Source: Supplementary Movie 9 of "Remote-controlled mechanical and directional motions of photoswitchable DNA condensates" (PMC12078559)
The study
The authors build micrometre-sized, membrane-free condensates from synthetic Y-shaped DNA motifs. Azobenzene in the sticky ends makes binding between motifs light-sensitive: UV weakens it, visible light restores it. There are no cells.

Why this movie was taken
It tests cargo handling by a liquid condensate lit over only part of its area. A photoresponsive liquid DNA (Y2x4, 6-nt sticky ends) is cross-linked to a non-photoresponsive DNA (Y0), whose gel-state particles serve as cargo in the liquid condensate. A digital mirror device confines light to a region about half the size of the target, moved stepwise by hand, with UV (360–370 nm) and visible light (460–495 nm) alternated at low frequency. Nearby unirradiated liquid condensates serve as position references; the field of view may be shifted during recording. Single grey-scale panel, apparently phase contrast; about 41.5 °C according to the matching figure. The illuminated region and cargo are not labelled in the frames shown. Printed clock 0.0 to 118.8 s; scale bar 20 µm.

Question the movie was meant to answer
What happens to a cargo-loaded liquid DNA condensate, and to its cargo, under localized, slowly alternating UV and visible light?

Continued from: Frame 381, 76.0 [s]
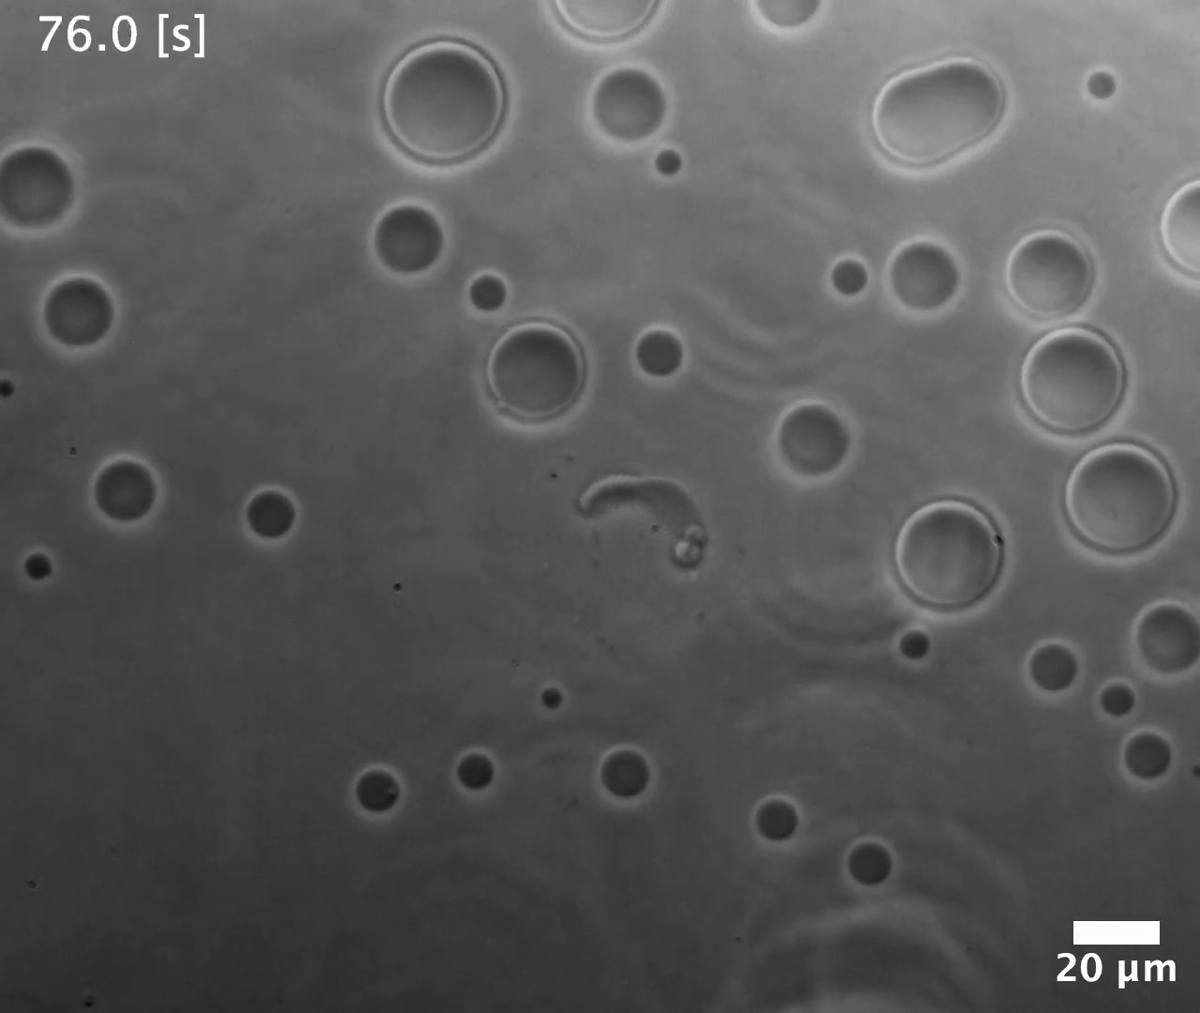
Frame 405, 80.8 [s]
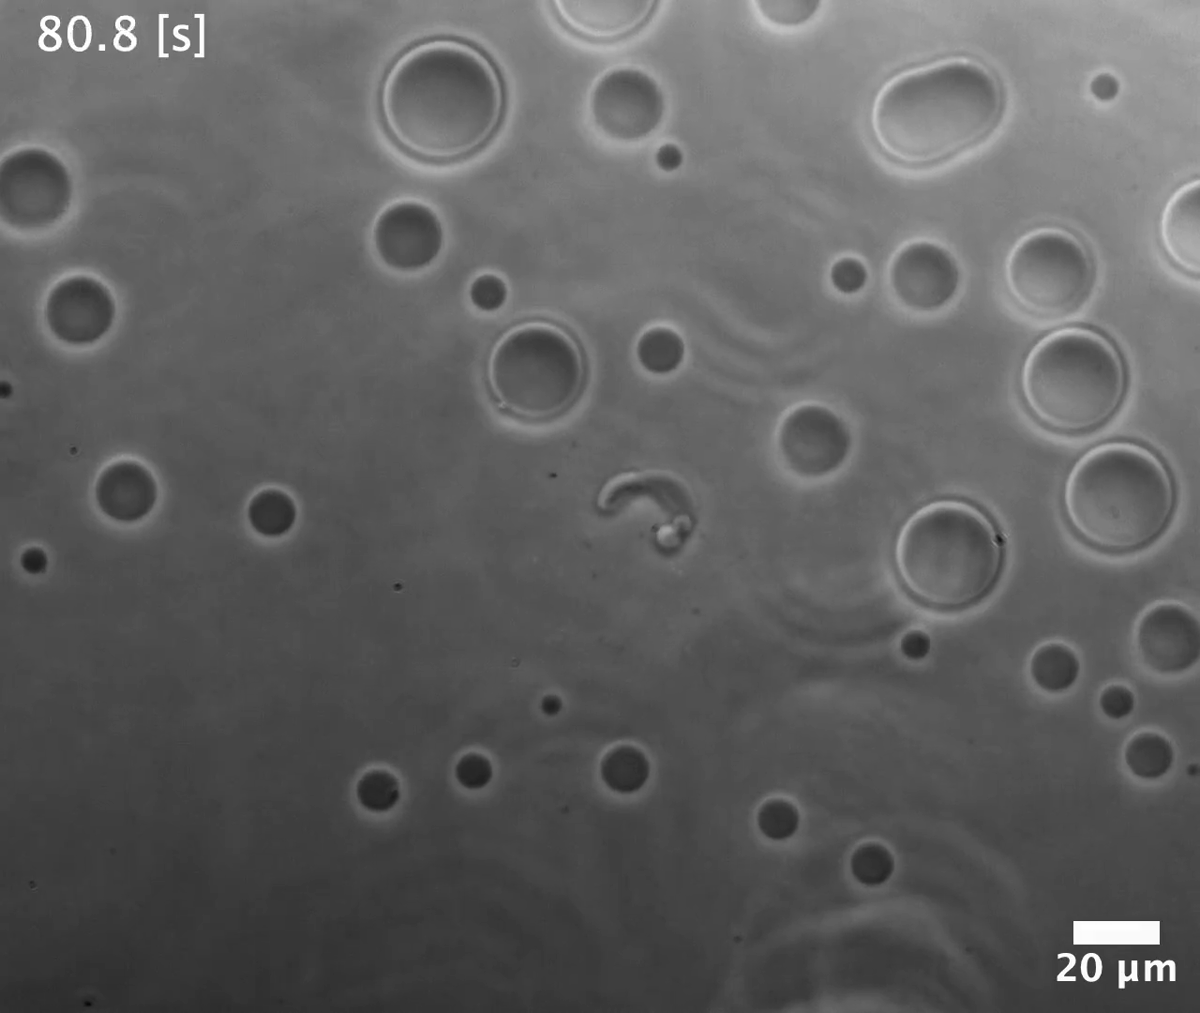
The loaded condensate has stopped spreading and is contracting, now pulling its cargo back with it. The arc's span falls steadily from about 30 to 23 µm as both arms draw in and curl into a hook, while its outer edge holds or advances by up to 1 µm. Surface tension is probably regaining the upper hand because UV has ended: the field goes black at 76.4 s and returns at its brighter level, probably the change to visible-light filters. No bright patch or sudden recoil follows within the interval, so this resembles the slow retraction before the 26 s pulse. Some further dissolution cannot be excluded, as grains beyond the liquid remain sparse.

The Y0 cargo, still compact, turns and moves about 5 µm with its arm, inward and toward the advancing edge. Nearby droplets jitter by no more than about 2 µm, mostly in other directions, so adhesion to the retracting liquid probably tows it. This is the clearest sign yet of the cargo following the advance, though part of the motion simply undoes the previous sideways drag. The particles remain at the arm's tip, not clearly re-engulfed.

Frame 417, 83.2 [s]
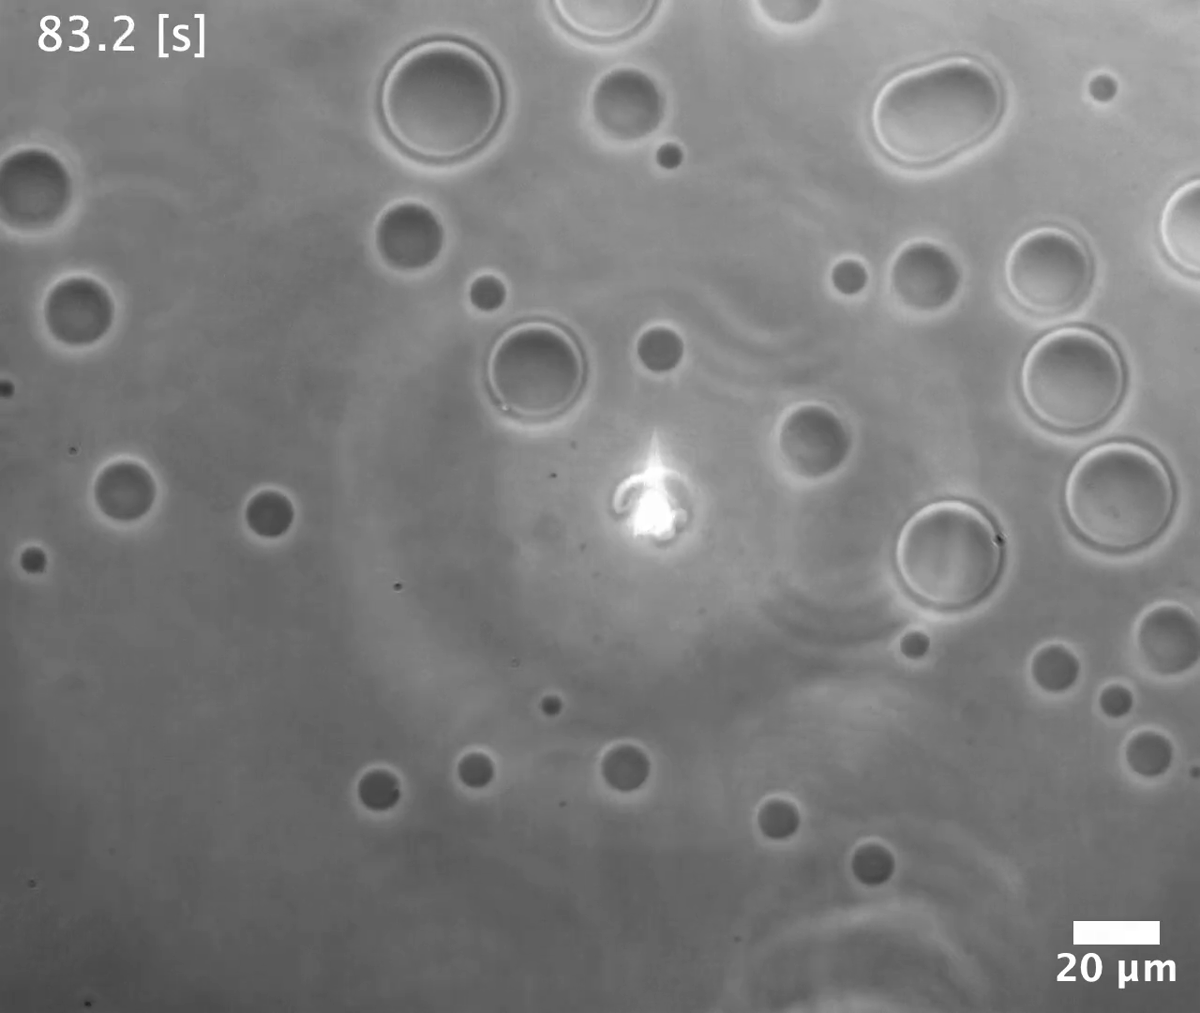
The loaded condensate is now contracting quickly, probably because visible light is returning its azobenzenes to trans and strengthening sticky-end pairing. A bright patch fills the notch by 81.2 s and stays on throughout. The arc's span falls from about 23 to 20 µm within that first step, then creeps to roughly 18 µm by 83.2 s. This is the third round in which such a patch has come with fast contraction, which supports reading it as visible light, although the wavelength itself is not shown.

The patch is more intense and larger than before, and its centre lies about 10 µm farther forward than at 63–64 s, its point crossing the arc to the outer edge. The lit region has therefore probably been stepped after the advancing liquid.

The free arm draws in most, while the outer edge barely moves, so surface tension is pulling the trailing liquid up to an edge that holds the ground gained under UV. Neighbours keep their size and shape.

A rounded body, probably Y0 cargo, remains visible at the other arm's tip. The cargo-side margin shifts perhaps 2–3 µm toward the outer edge, consistent with continued towing, but glare hides the pair and any re-engulfment. No clear re-condensation of grains is visible yet.

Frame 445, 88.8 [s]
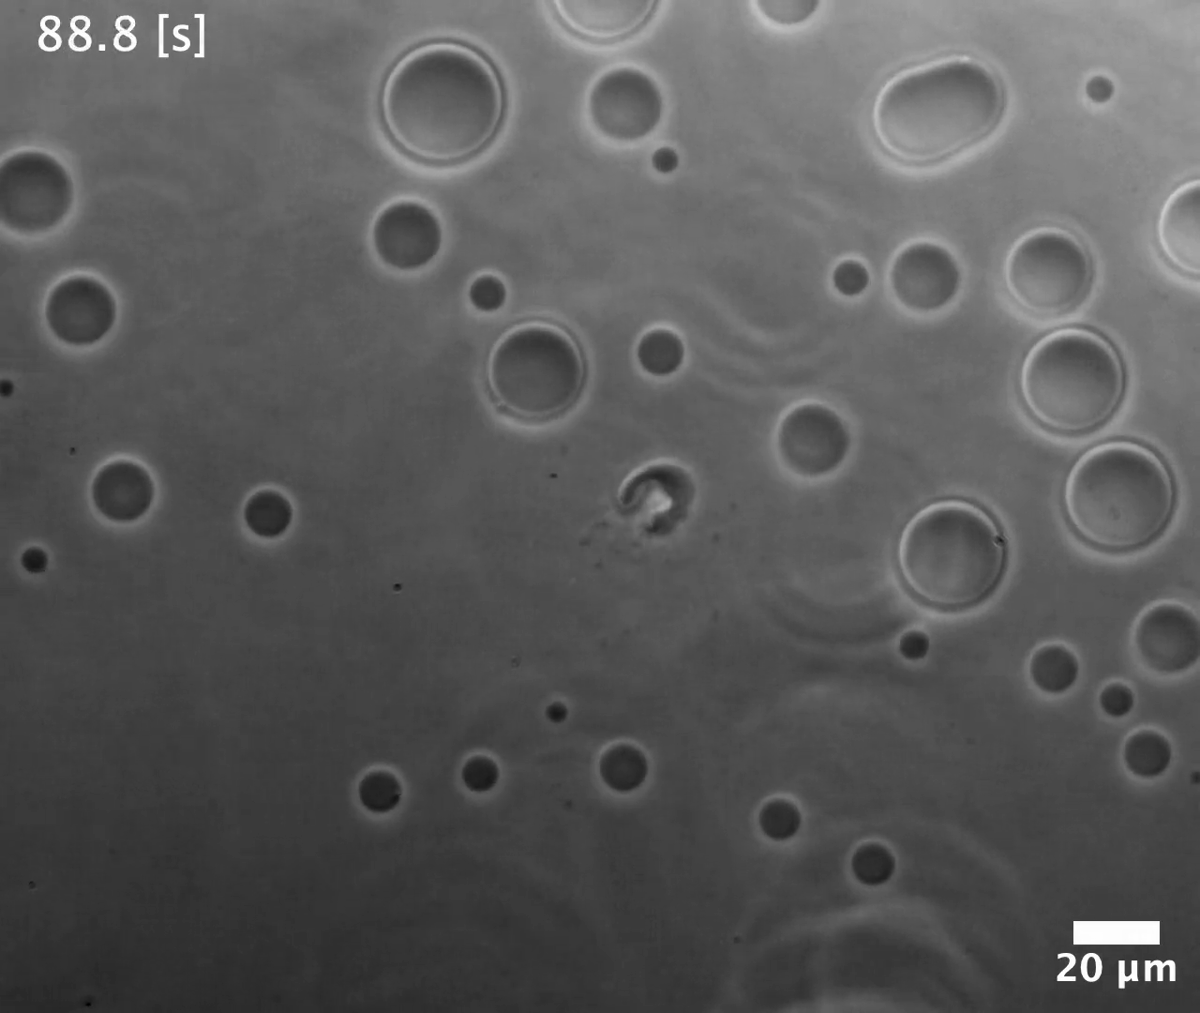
The loaded condensate has nearly finished its recoil and is now consolidating, as visible light probably restores more sticky-end pairing. The bright patch is off at 83.6–84.8 s, returns more weakly at 85.2–86.8 s and is off again by 87.2 s, yet the span shrinks by only about 1 µm, to 17–18 µm. The outer edge holds and the notch stays open, so the second pulse produces no comparable recoil. That fits a liquid growing more viscous as pairing recovers, though adhesion to cargo or glass could also resist closure. The field dims again from 88.4 s, probably the change back to UV filters, with no loosening yet.

With the glare gone at 84.0 s, a compact rounded body, probably Y0 cargo, sits inside the curled arm's tip. By 87.6 s its outline has merged into a darker, rough-edged lump. Liquid or re-condensing DNA may be coating it, but full re-engulfment is unproven and I see no clear further towing.

Fine grains reappear beyond the notch by 87.6 s, several seconds after the light came on at 81.2 s. This again points to re-condensation of dispersed DNA.

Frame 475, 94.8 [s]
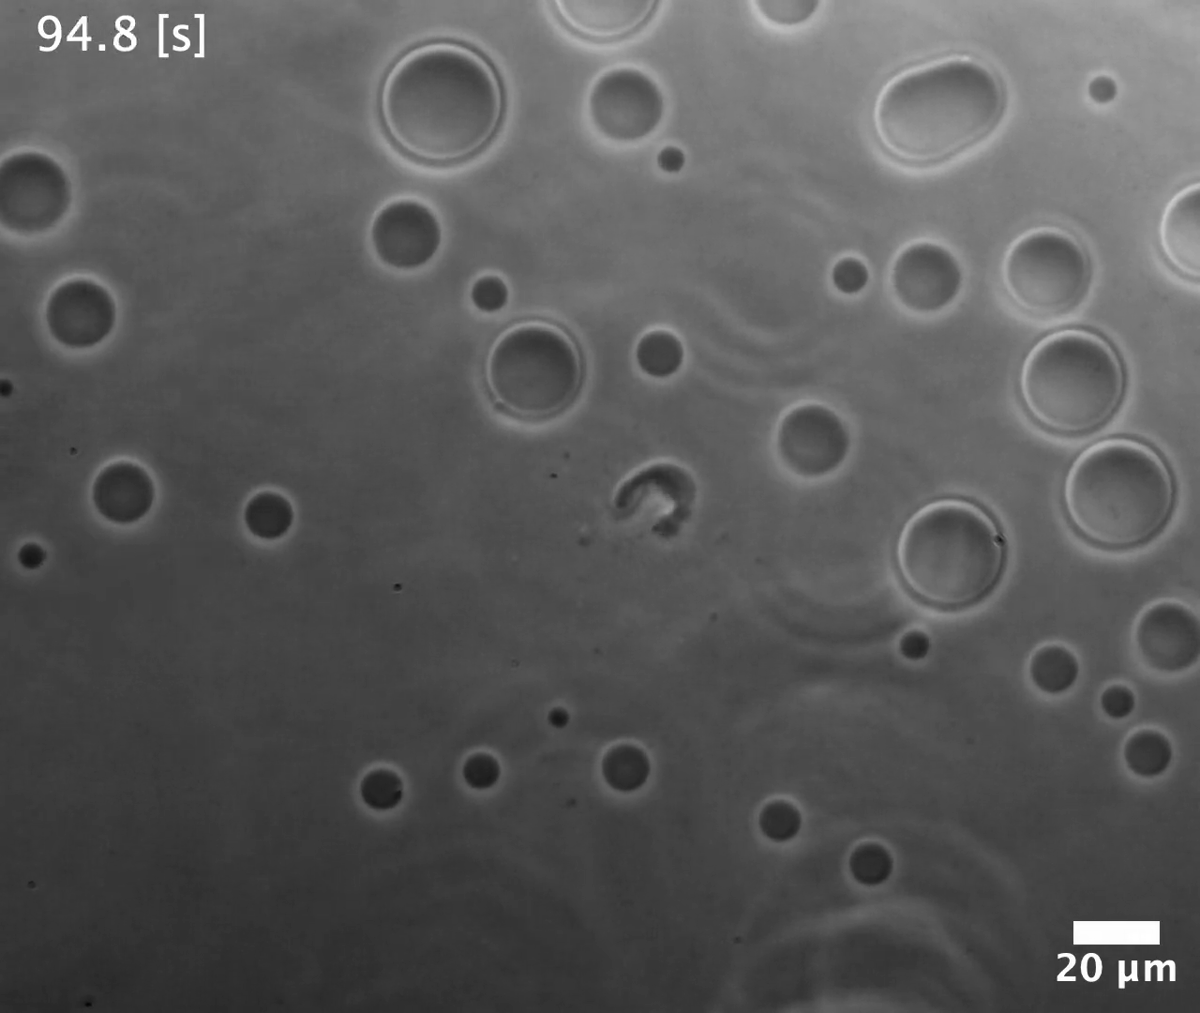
The loaded condensate is beginning to loosen for a fifth time, probably because UV has returned to the cargo side and its azobenzenes are weakening sticky-end pairing. The field brightens slightly at 92.8–94.4 s, as in most earlier UV rounds, and the notched shape gives way within one to two seconds. By 94.8 s the notch is wider and the body has thinned into a hook, with the free arm drawn out and the span up from about 17–18 to 19 µm. The outer edge has barely moved, so loss of DNA from the notch side probably dominates so far, with the outward flow of earlier rounds yet to develop.

Most grains beyond the notch fade at the same time, as expected of re-condensed photoresponsive DNA dissolving again. Neighbouring droplets keep their size and shape.

The dark lump that probably contains the Y0 cargo stays at the tip of the curled arm, shifting by only about 1 µm, no more than small droplets jitter. As liquid clears around it, the cargo appears to remain attached rather than fully engulfed, but individual particles cannot yet be distinguished.

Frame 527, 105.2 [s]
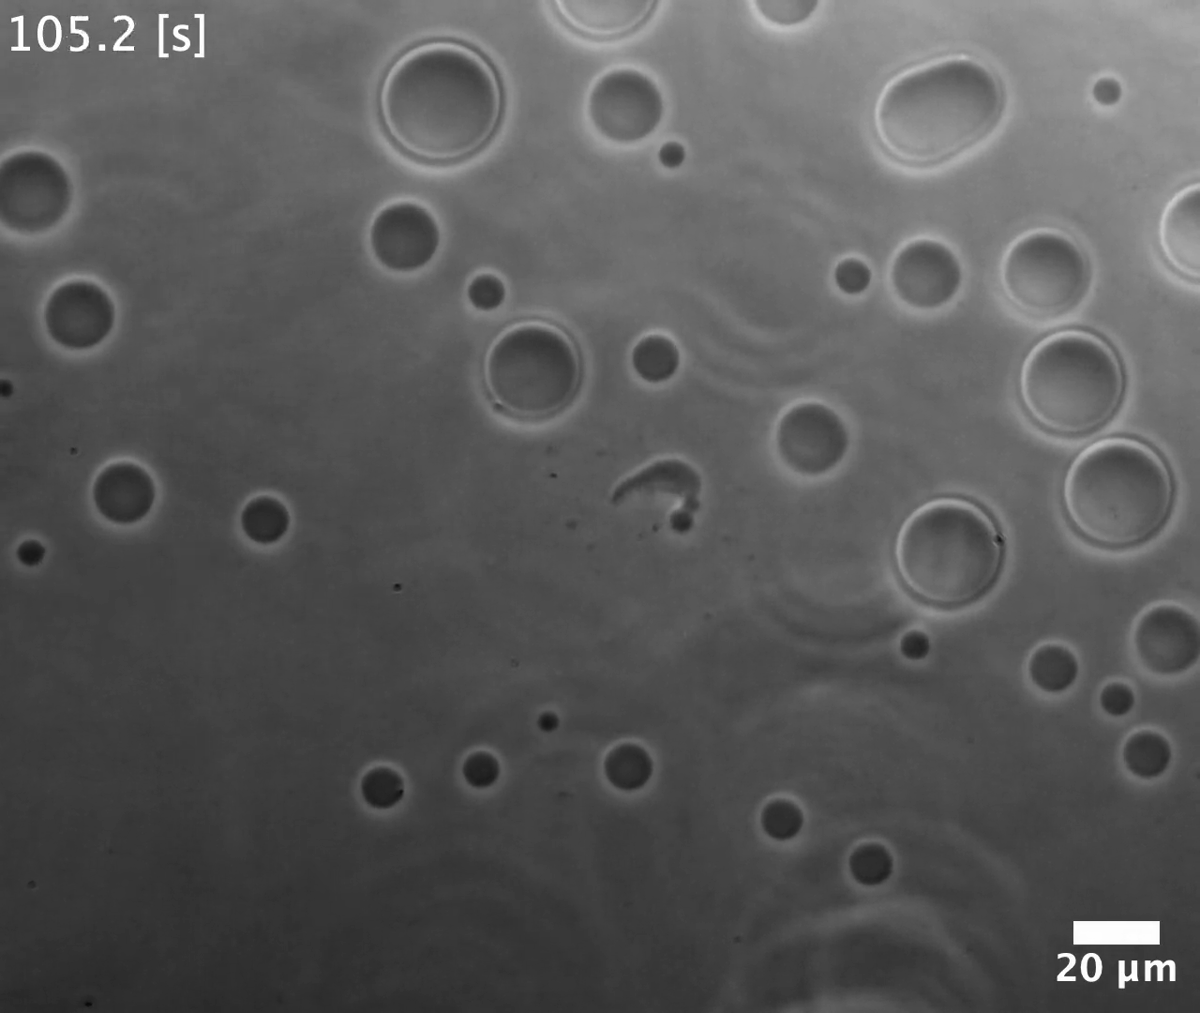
The loaded condensate loosens in a second, sharper step, now flowing outward as well as losing DNA, probably because another UV dose further weakened sticky-end pairing. It largely holds its hooked shape until 100.0 s. By 101.6 s the free arm has straightened into a taper, the span has widened from about 19 to 21–22 µm, and the outer edge has advanced 1–2 µm away from the gap. This supplies the outward flow missing from the last note. Little changes afterwards, so the response again comes as a quick step and then a standstill, with no recoil yet.

As the dark lump clears, a compact rounded body, probably Y0 cargo, stands out at the other arm's tip, with a smaller body beside it. The cargo shifts about 2–3 µm toward the advancing side during the same step, while nearby small droplets drift 1–2 µm, mostly the other way. Adhesion therefore probably drags the cargo with the liquid, though the distance is modest. The remaining liquid is visibly thin, so each round of forward flow probably costs photoresponsive DNA.

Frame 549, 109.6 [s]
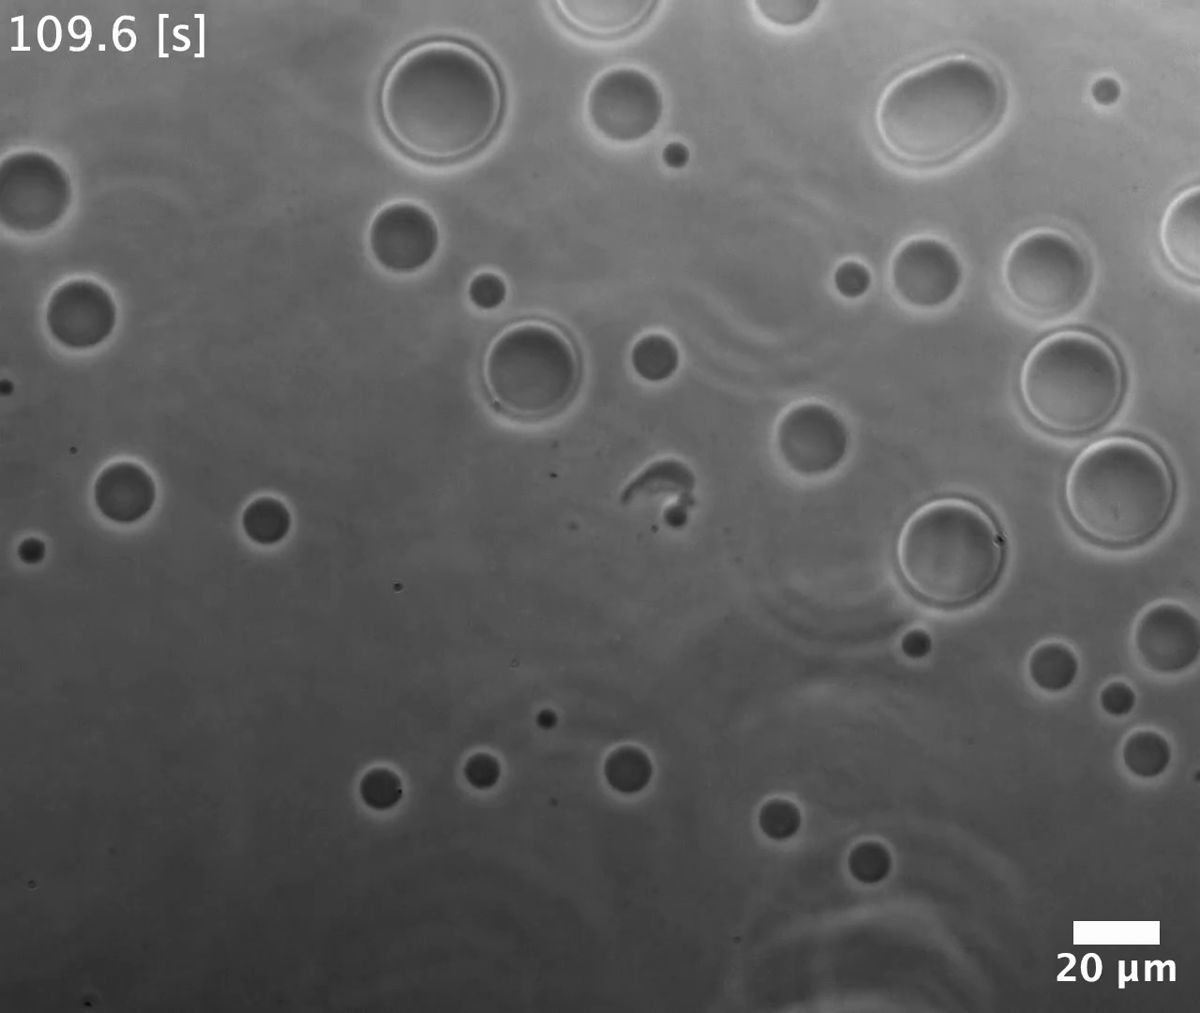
The loaded condensate has left its standstill and is slowly drawing in, probably because UV has ended and surface tension is regaining the upper hand. The field goes black at 105.6 s and returns at its brighter level, probably the change to visible-light filters. Its span falls gradually from about 21 to 17–18 µm: the free arm retracts by roughly 2 µm and the cargo-side shoulder by a little over 1 µm, while the outer edge holds. There is no sudden recoil or bright patch, so this resembles the slow contractions before the 26 s and 81 s pulses rather than the fast visible-light response. The arc narrows without obviously thickening, so some photoresponsive DNA may still be dissolving, and few grains re-condense beyond it.

The probable Y0 cargo stays compact at the curled arm's tip and moves about 1.5 µm inward and toward the outer edge, slightly more than most nearby small droplets jitter. That fits towing by the retracting arm, but only weakly. The cargo remains attached, not re-engulfed.

